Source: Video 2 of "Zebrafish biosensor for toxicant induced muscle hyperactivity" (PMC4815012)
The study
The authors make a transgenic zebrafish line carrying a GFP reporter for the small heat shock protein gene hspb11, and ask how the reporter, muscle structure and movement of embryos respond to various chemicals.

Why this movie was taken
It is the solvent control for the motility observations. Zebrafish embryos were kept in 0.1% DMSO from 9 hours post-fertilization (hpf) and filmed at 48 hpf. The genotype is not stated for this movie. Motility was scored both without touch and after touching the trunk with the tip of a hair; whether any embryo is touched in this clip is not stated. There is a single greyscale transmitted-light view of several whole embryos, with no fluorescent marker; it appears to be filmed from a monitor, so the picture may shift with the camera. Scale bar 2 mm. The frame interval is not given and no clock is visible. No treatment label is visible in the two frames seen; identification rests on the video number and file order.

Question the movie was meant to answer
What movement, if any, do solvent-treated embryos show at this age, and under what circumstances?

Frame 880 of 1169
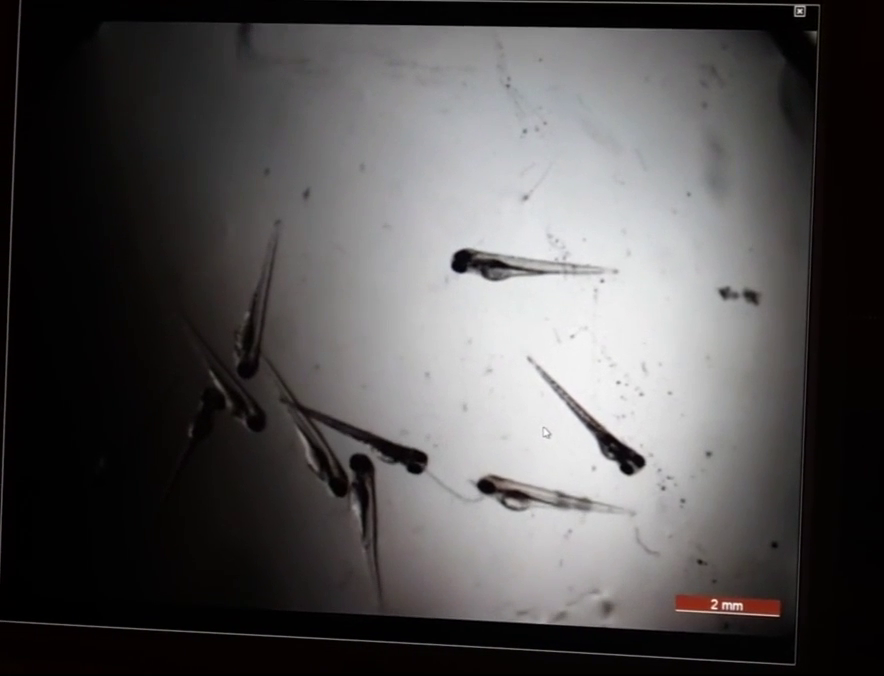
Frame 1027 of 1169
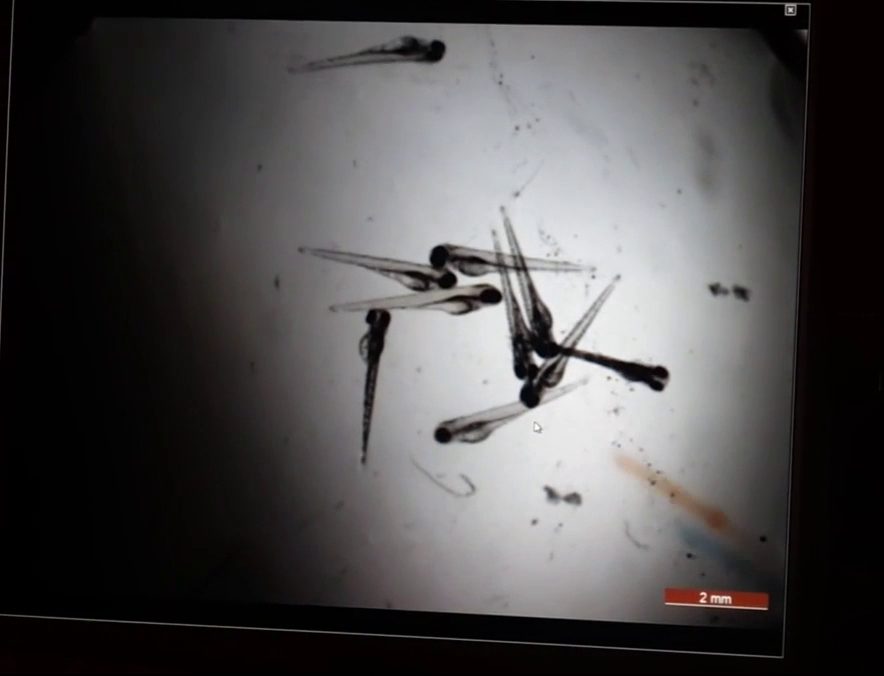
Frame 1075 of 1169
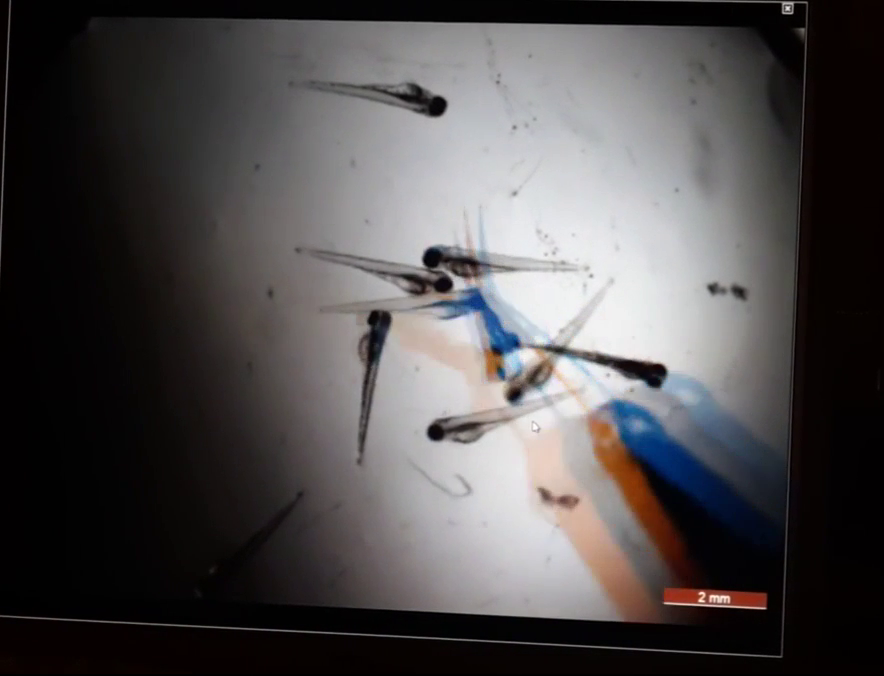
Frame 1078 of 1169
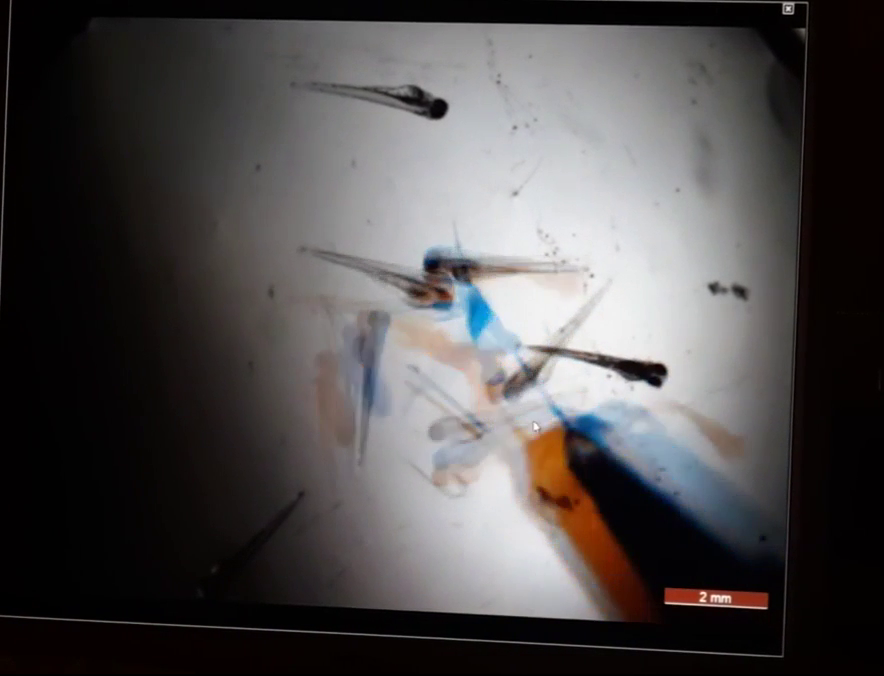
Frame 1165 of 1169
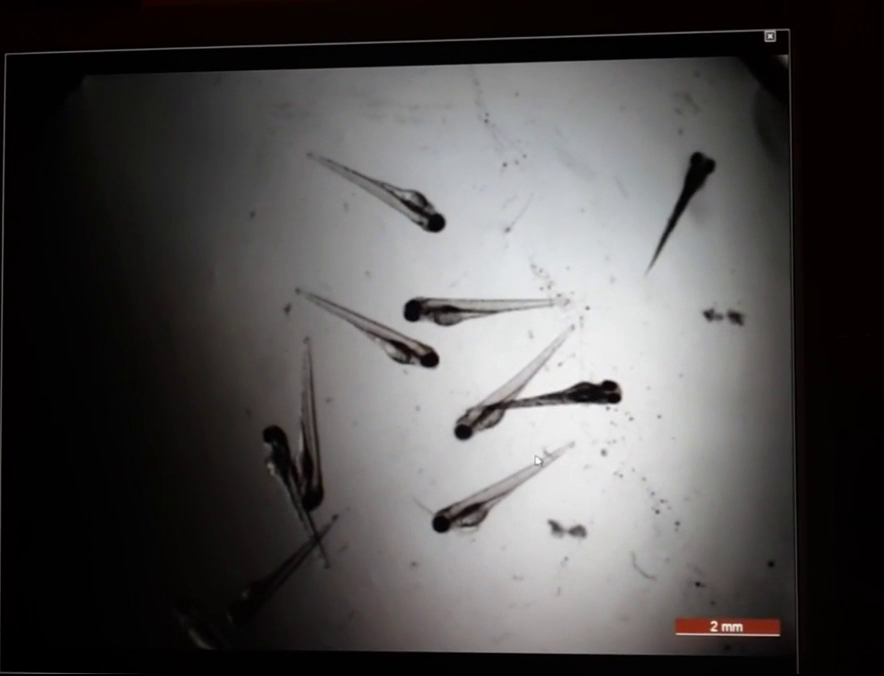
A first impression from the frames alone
A probable recent escapee swims twice more after the hair has gone. Seen: after the cluster empties, one embryo rests, beats its tail and advances about 1 mm with no hair in view, then curves and moves again some thirty frames later; the others stay at rest. Established: locomotor circuits can fire without touch, and sustained spontaneous swimming normally develops later. Inference: touch may leave the swim circuit excitable beyond the first bout, so that one stimulus yields spaced bouts. The untouched opening is quiet in the sampled frames, but this is one embryo and its identity through the cluster is only probable.

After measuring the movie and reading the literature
One fish swims again after hair leaves
After the hair had gone, one of nine trackable two-day-old fish embryos swam forward twice more while the other eight only drifted; the cause is untested, and the ordinary touch response or brushing a sibling's tail would do as well as a lasting 'primed' state.

What cannot be settled comes first. The clip gives no frame rate, no known touch to this embryo and no isolated or sham-probed fish, so the cause of its movement is untested.

Two-day-old zebrafish normally lie still and swim away when touched, and this solvent-control clip was published to show that: its caption says embryos do not move without touch. One embryo near the upper margin nevertheless swims twice after the hair has gone. The hair is absent from frame 1097. After removing camera motion, the head advances about 1.2 mm at 1099-1105, drifts back 0.67 mm, then advances about 1.7 mm while turning at 1131-1139. The tail bends in both, and overlay and dish marks stay within 1 px across the second. This is 1 of 9 trackable embryos; the other 8 only drift. In sampled frames of the untouched opening no embryo swims.

The embryo probably left the cluster at the stimulation of 1073-1079, though it was not tracked through it. It was not fully at rest before bout 1: its tail still beat at 1087-1093.

I first favoured contact with a sibling. The focal tail overlaps a resting sibling's tail tip before bout 1, and drifts back until the visible gap has closed from 0.96 to 0.32 mm just before bout 2. Contact is not resolved, however, and a further check went against it: another upright embryo lies across a sibling throughout 1095-1163 without a bout in either, and touching embryos lie still elsewhere. Overlap alone is therefore not sufficient. New contact remains possible.

The plainest reading is a continued touch response. Burst swimming after touch at this age lasts a few seconds (PMC13642170), and infrequent spontaneous bursts may begin at 2-3 days, although another paper says about four. Against any general after-effect, no companion made later bouts, including embryos that also changed place at the same stimulation.

The source paper scores twitching without touch and failure to escape. Figure S1, opened, plots only percentage impaired per dose, and Figure 5 concerns slow calcium sampling at 72 hpf. Neither reports later bouts. The other movies cannot serve as controls. A second embryo leaves the right edge with no hair visible at about 1019-1023, perhaps from an off-screen cause.

The observation stands; the primed-circuit interpretation is undecided, at about 8%. What remains new is small: two separated late bouts in one embryo.

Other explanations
1. Tail contact with a resting sibling (about 30%, lowered from my first 50%). For: 2 of 2 bouts begin when the tail overlaps, or has drifted to its closest visible approach (0.32 mm) to, the sibling's tail; no third bout once clear. Against: contact not resolved at 1129; overlap lasted at least 10 frames before bout 1; a second pair overlaps for the whole 1095-1163 with 0 bouts; crossed or touching embryos also lie still at 1-157 and in the cluster at about 631-699. So overlap alone is not sufficient. Those contacts are mostly long-standing rather than new, which leaves the idea open. Noticed after the fact.
2. Spontaneous burst swimming (about 15%). For: emerges at 2-3 dpf as infrequent bursts (PMC8492062). Against: none seen in the opening; PMC4849578 puts it at about 4 dpf.
3. Water disturbance or vibration (about 10%). For: bout 1 starts within about 4 frames of the hair leaving. Against: hair several mm away, 0 of 8 companions respond, no dish shift at bout 2.
4. Camera motion or drift artefact (below 2%). Bouts survive registration and the tail bends; drift is slow and backward.

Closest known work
Nearest: PMC13642170 (opened, passages): at 2 dpf a light touch to tail or head elicits burst swimming lasting a few seconds. Same age and stimulus; one isolated fish, total distance and duration. Left as new: only that the movement in one embryo came as two separated bouts with stillness between.
PMC8492062 (opened, passages): touch-evoked swimming from about 27 hpf, spontaneous swimming at 2-3 dpf as long infrequent bursts; no post-touch analysis.
PMC4849578 (opened, passages): no spontaneous swimming until about 4 dpf.
PMC7029186 (opened, passages; sequence from abstract): coiling to burst to beat-and-glide; experiments at 3-5 dpf.
PMC6449028 (abstract only): rapid habituation of touch-evoked escape, opposite in direction to sensitisation.
No paper found reports a raised bout rate after touch at 48 hpf; search limited to open titles and abstracts.

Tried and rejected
First registration failed before 1107; RANSAC affine registration worked on 490 of 585 frames, failing in part of the opening and mostly at 717-855. Whole-field motion statistics detect the focal bouts but rise with hand, hair and edge motion, so give no bout rate for the rest of the film; the opening was judged by eye on sampled frames. Per-embryo tracking of nine embryos detects the focal bouts and no others. Sibling contact as my first leading cause was demoted after the overlapping-pair check. Camera shake, dish bump, splice and passive drift rejected for bout 2. Other candidates: right-hand embryo's tail beats at 741-753 with the hair still present; a resting embryo pivots at 857-863 as a swimming sibling crosses, possibly pushed.

